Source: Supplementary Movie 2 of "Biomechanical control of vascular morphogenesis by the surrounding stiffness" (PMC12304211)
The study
The authors grow human umbilical vein endothelial cells (HUVECs) in a microfluidic device, where they sprout together from a medium channel into a fibrin-collagen gel and form vessel-like branches with a lumen. Human lung fibroblasts sit in a separate channel. The authors ask how branch elongation and lumen development relate to each other, and what the surroundings of the vessel do in this.

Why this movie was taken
It is part of the basic description of how a new lumen develops around the tip of a branch, in on-chip angiogenesis of endothelial cells. No pericytes, drug, gel stiffening or added pressure is mentioned for this movie. It is a single grey panel of transmitted light, apparently differential interference contrast (DIC), with no fluorescent marker. The branch runs from lower left to upper right; no structures are labelled. One image every 2 min; the clock at upper left is hr:min and runs from 00:00 to 03:00. No scale bar is visible.

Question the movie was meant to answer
Where in the branch is the lumen, and how do its position and shape change over time relative to the branch tip?

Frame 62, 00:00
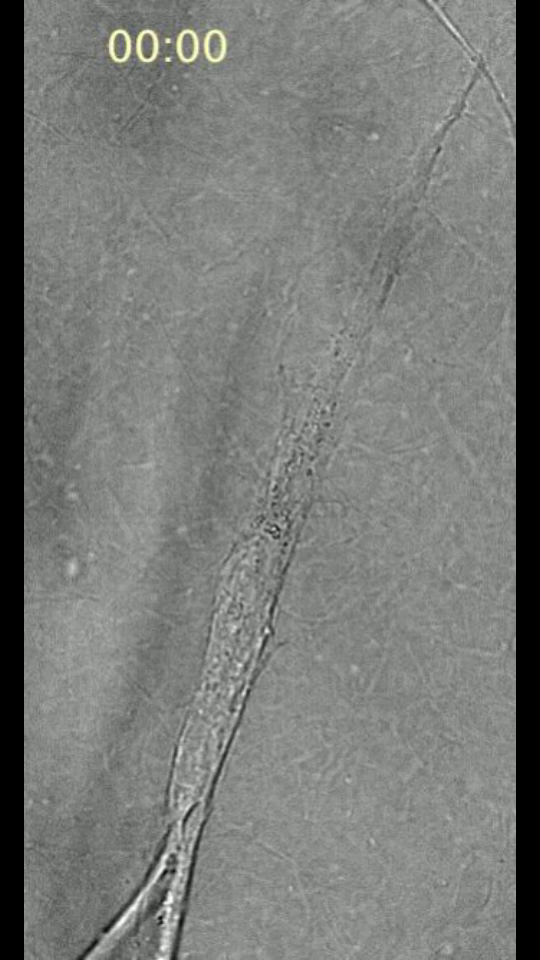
Endothelial cells here have left the medium channel together and invaded a fibrin-collagen gel as a multicellular branch. A leading cell normally pulls on matrix fibres with thin protrusions, while followers stay joined to it by junctions. A lumen forms when cells separate their apical faces, or extend an existing cavity, and fluid fills the space; the wall cells and surrounding gel must yield to it. The experiment asks where that cavity lies behind the tip, and whether it advances with the tip or lags behind.

At the start, the leading end is drawn out into a slender process that reaches a thin fibre-like strand at the far end, perhaps another cell's extension; contact cannot be proved in one focal plane. Behind it lies a granular stretch, probably organelle-rich cytoplasm around the front cell bodies, with fine lateral protrusions. The stalk then widens between two sharp, nearly parallel borders, and rearward it pinches into a granule-filled neck. Behind the neck two thick borders spread apart, enclosing smoother ground; they could be the walls of a wider, hollow base, or two strands meeting.

The widened stalk looks filled with granular follower cytoplasm. The best lumen candidates are therefore the flared base and a small smooth sliver just ahead of the neck, but without a label I can't yet place a lumen confidently. The narrow front shows no open cavity.

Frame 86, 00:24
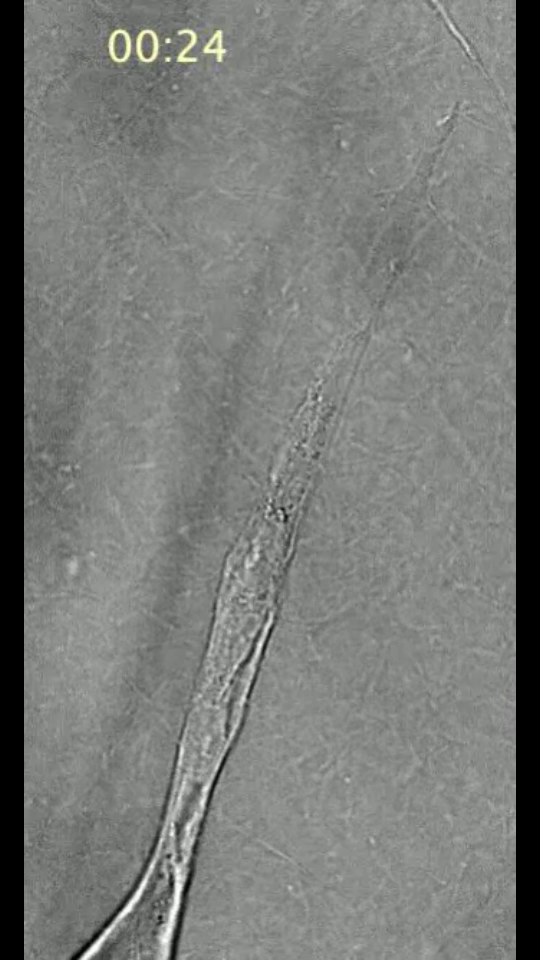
Smooth, clear spaces are opening inside the stalk while the tip loses ground, so here the cavity does not need an advancing tip. A narrow cleft appears along one side wall of the mid-stalk by 00:08 and lengthens steadily. A second, present at the start as a sliver just ahead of the rear neck, widens and stretches. Granular cytoplasm still separates them, so I see no continuous lumen yet. Fluid is probably parting cell surfaces, or a cavity behind is pushing forward; large vacuoles or a cell edge folding over would look similar.

At the rear, the two diverging borders run more and more smoothly into the stalk's side walls, which favours the walls of a wider, perhaps already hollow, base over two strands meeting. Dark granules still plug the neck.

The leading process lets go of the far strand between 00:16 and 00:20 and shortens slightly, probably as adhesion fails under tension. The granular front behind it barely moves.

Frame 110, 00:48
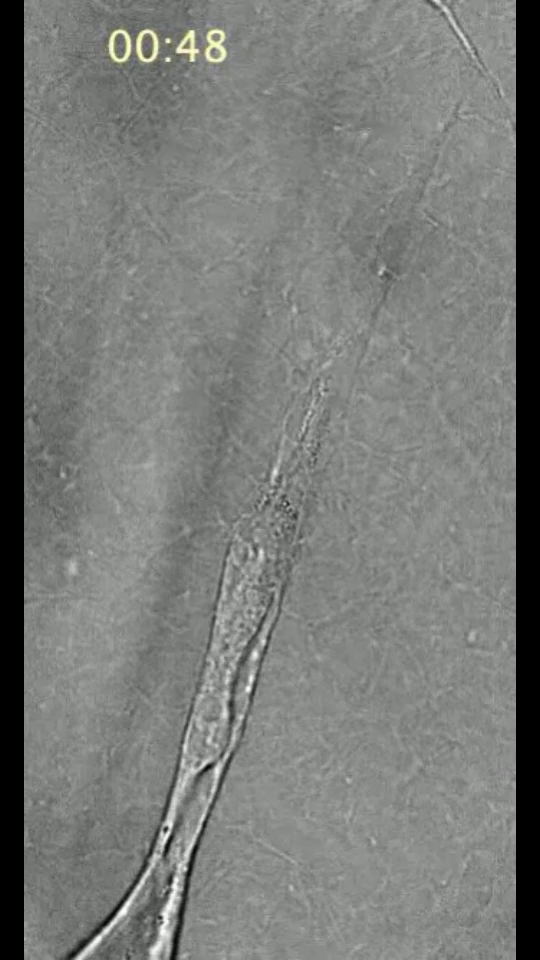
The rear cavity is inflating into the best lumen candidate so far, still well behind a tip that does not advance. Between 00:24 and about 00:36 it broadens from a slit to about half the stalk's width, with a rounded front, while the granules at its rear neck shift onto one wall and the passage toward the flared base clears. This favours a lumen continuous with the base, though one focal plane cannot prove it.

That front holds still at first, then from about 00:40 it reaches obliquely tipward along the side wall. The side cleft's rear end stays in place until about 00:42 and then extends back a little, so by 00:48 the two nearly meet. A granular cell body, with an oval outline that is perhaps its nucleus, lies against the opposite wall and creeps tipward by about a fifth of the stalk's width. Fluid is probably opening a route beside this cell rather than through it; a thin partition may remain, and active cell reshaping could look similar.

Farther forward, the granular stretch thins and its fine protrusions remodel, but the leading process holds its position. Lumen widening and tip advance are therefore uncoupled here.

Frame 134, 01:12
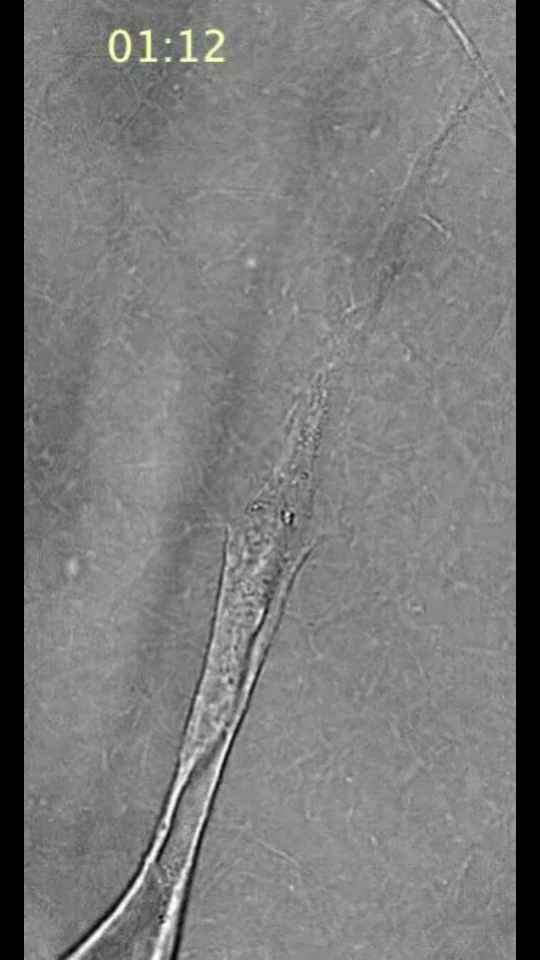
The two cavities join along one side of the stalk, then nearly pinch apart again, so the new lumen is still unstable. Between about 00:52 and 01:00 the granular cell body separates from the opposite wall, leaving a continuous clear path from the rear cavity into the side cleft. From 01:06 it touches that wall again, and by 01:12 the rear cavity tapers to a point. The contact lies beside the cell's oval outline, probably its nucleus, so the bulkiest part of the cell makes the narrowest part of the channel. Probably fluid pressure opened the gap and cell tension or spreading narrowed it; a shift in focal plane could contribute.

At the front of the stalk, the wall beside the cleft grows a free-ended spur from about 00:56 that splays into the gel, and a smaller one appears opposite. Follower cells may be forming a sleeve around the granular front cell, whose body barely advances. The leading process remodels and reaches close to the far strand again.

Granular material and a fine line now cross the rear neck, so my inference of a cleared passage to the base is less secure.

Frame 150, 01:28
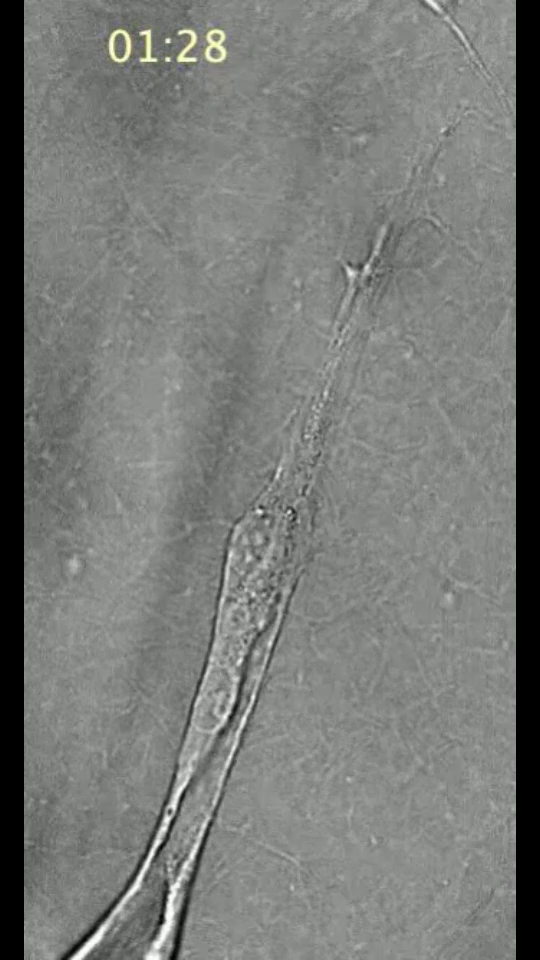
The lumen reopens beside the granular cell body, so the pinch was reversible. The cell stays against the opposite wall until about 01:22, then draws back within a few minutes, and by 01:28 one slender clear channel links the rear cavity to the side cleft. An oval outline, probably its nucleus, sharpens beside the channel. The cell is probably being pressed or pulling itself into one wall, making the lumen eccentric; renewed fluid pressure or cell contraction could each do this, and better focus may exaggerate it. The cleft's forward end shortens a little as granules cover it, so the reopening adds no reach.

Around the front of the stalk, the splayed spur fades and the opposite shoulder rounds inward, so the flared sleeve is becoming a smoother, tapered outline. Farther ahead, a side protrusion forms a small forked stub by 01:16, shifts tipward until about 01:26 and persists. The leading process turns beaded and its faint end comes close to the far strand at 01:14–01:16, then withdraws by 01:18; it thickens in part but gains no ground.

Granules and a fine line still cross the rear neck, leaving its connection to the base unresolved.

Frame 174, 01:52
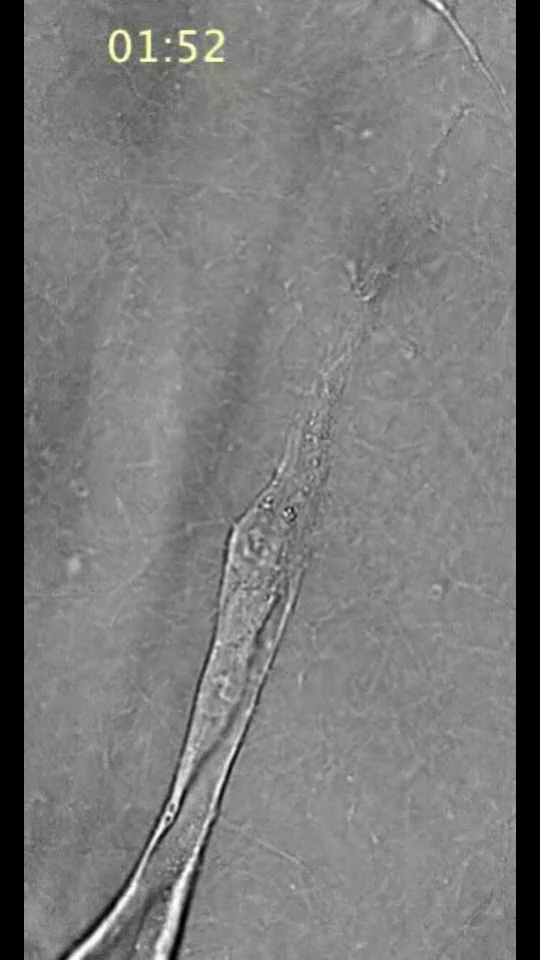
The lumen stops flickering: one eccentric channel stays open beside the granular cell body throughout. The cell is not still, though. Its oval nucleus, kept against the opposite wall, creeps tipward by about a quarter of the stalk's width, and the channel's narrow forward end regains a similar short distance along the side wall. The channel is mainly stabilising, with slight elongation. The wall on the channel side thins and puts out fine spikes into the gel around 01:36–01:44, then is sharp and straight again by 01:52. Its cells are probably probing and re-gripping the matrix while bearing pressure from inside, though small focus shifts could alter its contrast.

At the rear neck, the fine crossing line fades after about 01:40 and the granules spread over the channel. This again favours continuity with the flared base; they probably belong to a wall cell above or below the cavity.

Ahead, the leading process thins until only a faint thread continues beyond the forked stub. The tip cell is probably withdrawing cytoplasm, but could partly be leaving focus. The lumen therefore persists without tip advance.

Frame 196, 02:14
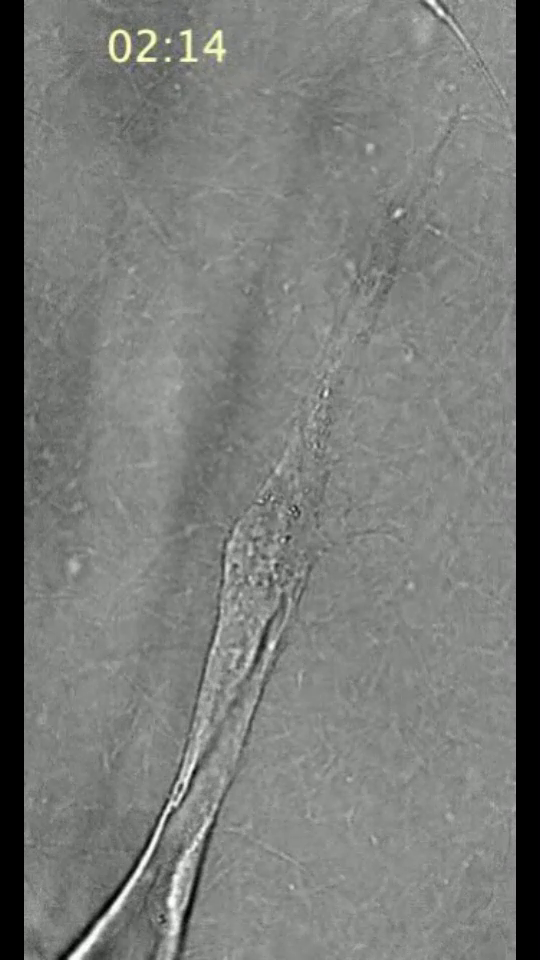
The lumen gains width, and its broad rear part follows a cell that is moving tipward. The granular cell's nucleus makes its quickest advance so far, about half the stalk's width, before its outline blurs by 02:14, and the clear channel behind it broadens to roughly half the stalk. The narrow front end of the lumen stays almost fixed, so the cell is probably sliding past the cavity or being reshaped by its pressure. A raised edge lines the cell's lumen-facing side around 02:02–02:10, perhaps a membrane fold or a tensed cortex.

The channel-side wall changes from a thick bright border to a thin one after about 02:06, as granules appear farther forward over the channel. A wall cell is probably spreading forward and flattening, though tilt or focus could contribute.

Fine protrusions fan into the gel from the front shoulder from about 02:02, probably gripping matrix. The leading process becomes clearer again and still ends where it did at 01:52, beside a curved fibre that bridges to the far strand and has been there since it let go. Its earlier thinning was therefore not a lasting withdrawal. The granular front body still makes little progress.

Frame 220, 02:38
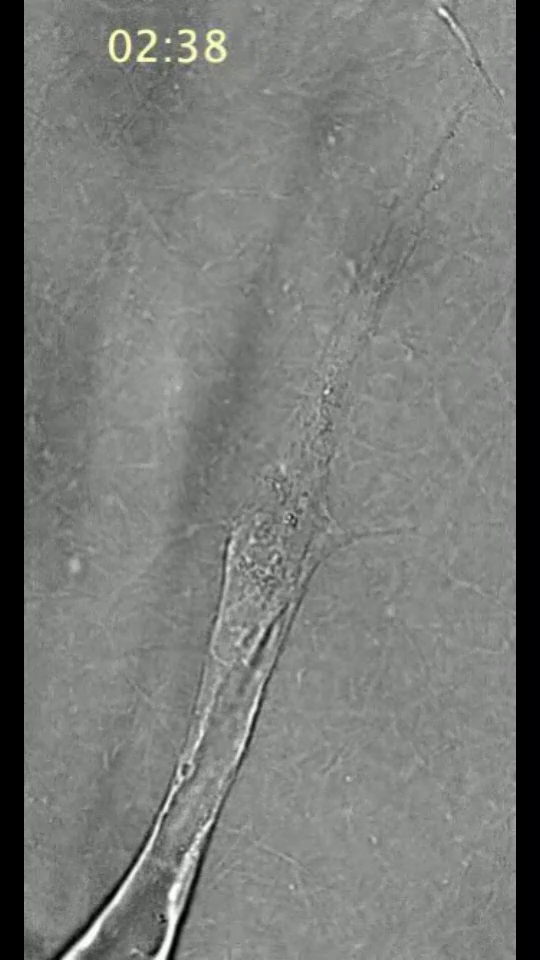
The lumen's full-width part now advances toward the tip, filling space that the granular cell had occupied, while its narrow forward cleft stays put. Between 02:18 and 02:26 the oblique edge of this cell, which had crossed the stalk, fades. By 02:30 the same nucleus, carried farther tipward, sits as a rounded outline at the cell's rear, and by 02:38 only a thin strip trails along the opposite wall. Behind it lies a clear, nearly parallel-sided tube, and the mid-stalk itself has swollen by about a tenth, so the gel yields as well as the cell. The follower is probably migrating forward and retracting its tail; flattening into the wall by fluid pressure could add to this, and spreading out of focus could look similar.

A small ring-like body in that strip shifts tipward, rounds up by about 02:22 and persists, possibly a vacuole or membrane fold. The channel-side wall regains its thick, bright border from about 02:30, so its earlier thinning was reversible.

The front shoulder's protrusions consolidate into a longer branched one, probably anchoring in matrix. The leading process gains little ground, so broad lumen is closing the distance to a nearly stationary tip.

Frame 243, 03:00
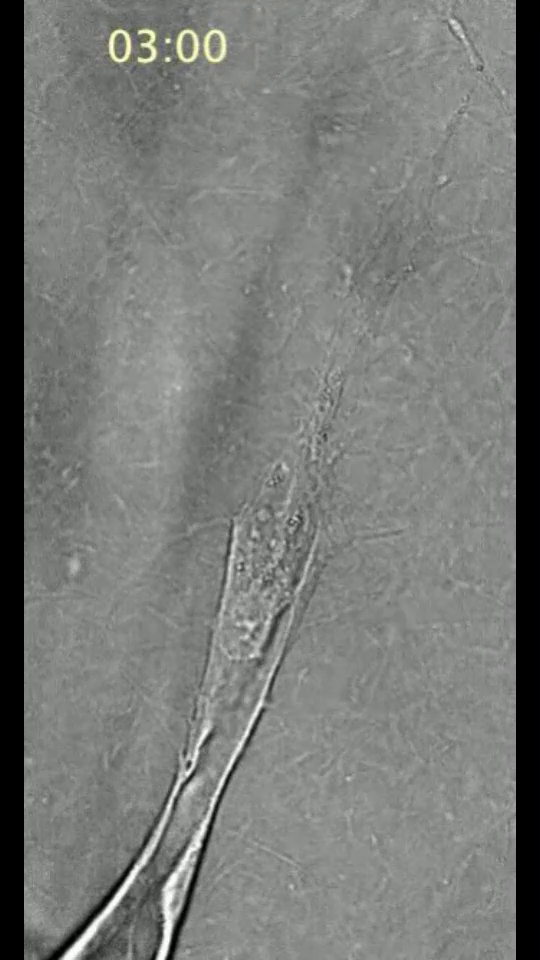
The broad lumen consolidates its advance, while a new cleft opens ahead of it along the same side wall. The granular cell's rounded rear, holding its probable nucleus, moves only slightly, so full-width lumen still stops there, and the narrow cleft persists along its side. From 02:40 a second cleft parts the granular front body from the wall near the shoulder, beyond a short stretch where cell and wall still touch. It is sharpest until about 02:56 and less distinct by 03:00. This resembles the way the first cleft opened ahead of the rear cavity, but I do not see the two join.

On the opposite wall, the ring-like body slims after about 02:52, and by 03:00 a ridge projects from beside it into the lumen, narrowing the channel locally. This is probably a retracting cell tail or a junctional fold drawn inward by cortical tension; a tilted cell edge could look similar.

The shoulder's protrusion loses its visible root, but its outer part stays as a straight line in the gel, perhaps a thin anchor or an aligned fibre. The leading process appears to meet the far strand again at 02:54–02:58, then breaks off by 03:00. Over three hours, the lumen has opened, joined and broadened behind a tip with no net advance.

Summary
Endothelial cells invade the gel as a joined column, and a lumen opens where cell surfaces part and fluid probably fills the gap. Here that happened behind a tip that gained no net ground. At 00:00 the stalk was mostly granular cytoplasm ahead of a flared, perhaps already hollow, base. The leading process let go of the far strand at 00:16–00:20, neared it at 01:14–01:16 and appeared to meet it again at 02:54–02:58, without holding. A cleft opened along one wall by 00:08, and a rear cavity inflated between 00:24 and about 00:36. They joined beside a granular follower cell at about 00:52–01:00, were pinched nearly shut from 01:06 to 01:22, and then stayed open. Throughout, that cell's probable nucleus crept tipward, by about two stalk widths in all, mostly before 02:30. The channel broadened behind it, from about a quarter to two-thirds of the mid-stalk's width, and the stalk swelled by 15–25%. By 02:38 full-width lumen had replaced the cell's rear part. It then held to 03:00, while a second cleft appeared ahead. Fluid pressure, cell movement and contraction, and gel resistance probably set this balance together, but none was measured. The lumen's openness to the base is likely, not proved.

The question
Partly answered. The likely lumen lies in the stalk, behind the granular front body and leading process; I see no open cavity at the tip. It begins as a side cleft plus a rear cavity (00:48), becomes one slender eccentric channel (01:28), widens (02:14), and ends as a broad tube with a narrow forward cleft (03:00). Its full-width front moves from base toward tip, while the cleft's forward end shifts back and forth by less than half a stalk width after about 00:48 and the tip makes no net advance, so the broad lumen gains on the tip. One unlabelled focal plane cannot prove that these spaces are fluid-filled and continuous, and one pausing branch cannot show what happens during elongation.

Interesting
First, broad lumen follows a follower cell that moves tipward while the front cell's granules stay in place. Its nucleus is displaced steadily from the start, before the wide channel reaches it, so migration is more likely than flattening alone, though pressure could help push it. I am fairly sure of the displacement, not its cause. In mouse aortic sprouts, followers approach and overtake tip cells, which may then turn back (PMC6594931); whether this one would do so is unknown. Mosaic membrane and nuclear labels, with junction and apical markers in 3D, would distinguish these.

Second, the channel nearly closed from 01:06 and reopened after 01:22, at the level of the nucleus. Pressure, cortical tension and the cell's own bulk may be close to balance before the wall stabilises. I am moderately sure, since focus could contribute. Fluorescent dextran supplied from the base would test patency; changing pressure or inhibiting myosin II would test the cause.

Third, cells at the stalk's front shoulder, not only the tip, put out protrusions. The first (about 00:56) faded by 01:28; a later one (from 02:02) left a straight line in the gel that was still there at 03:00. They may grip or remodel matrix where the lumen will widen. The protrusions are clear; their role is a guess. Imaging collagen displacement and basement membrane, then ablating protrusions, would test it.

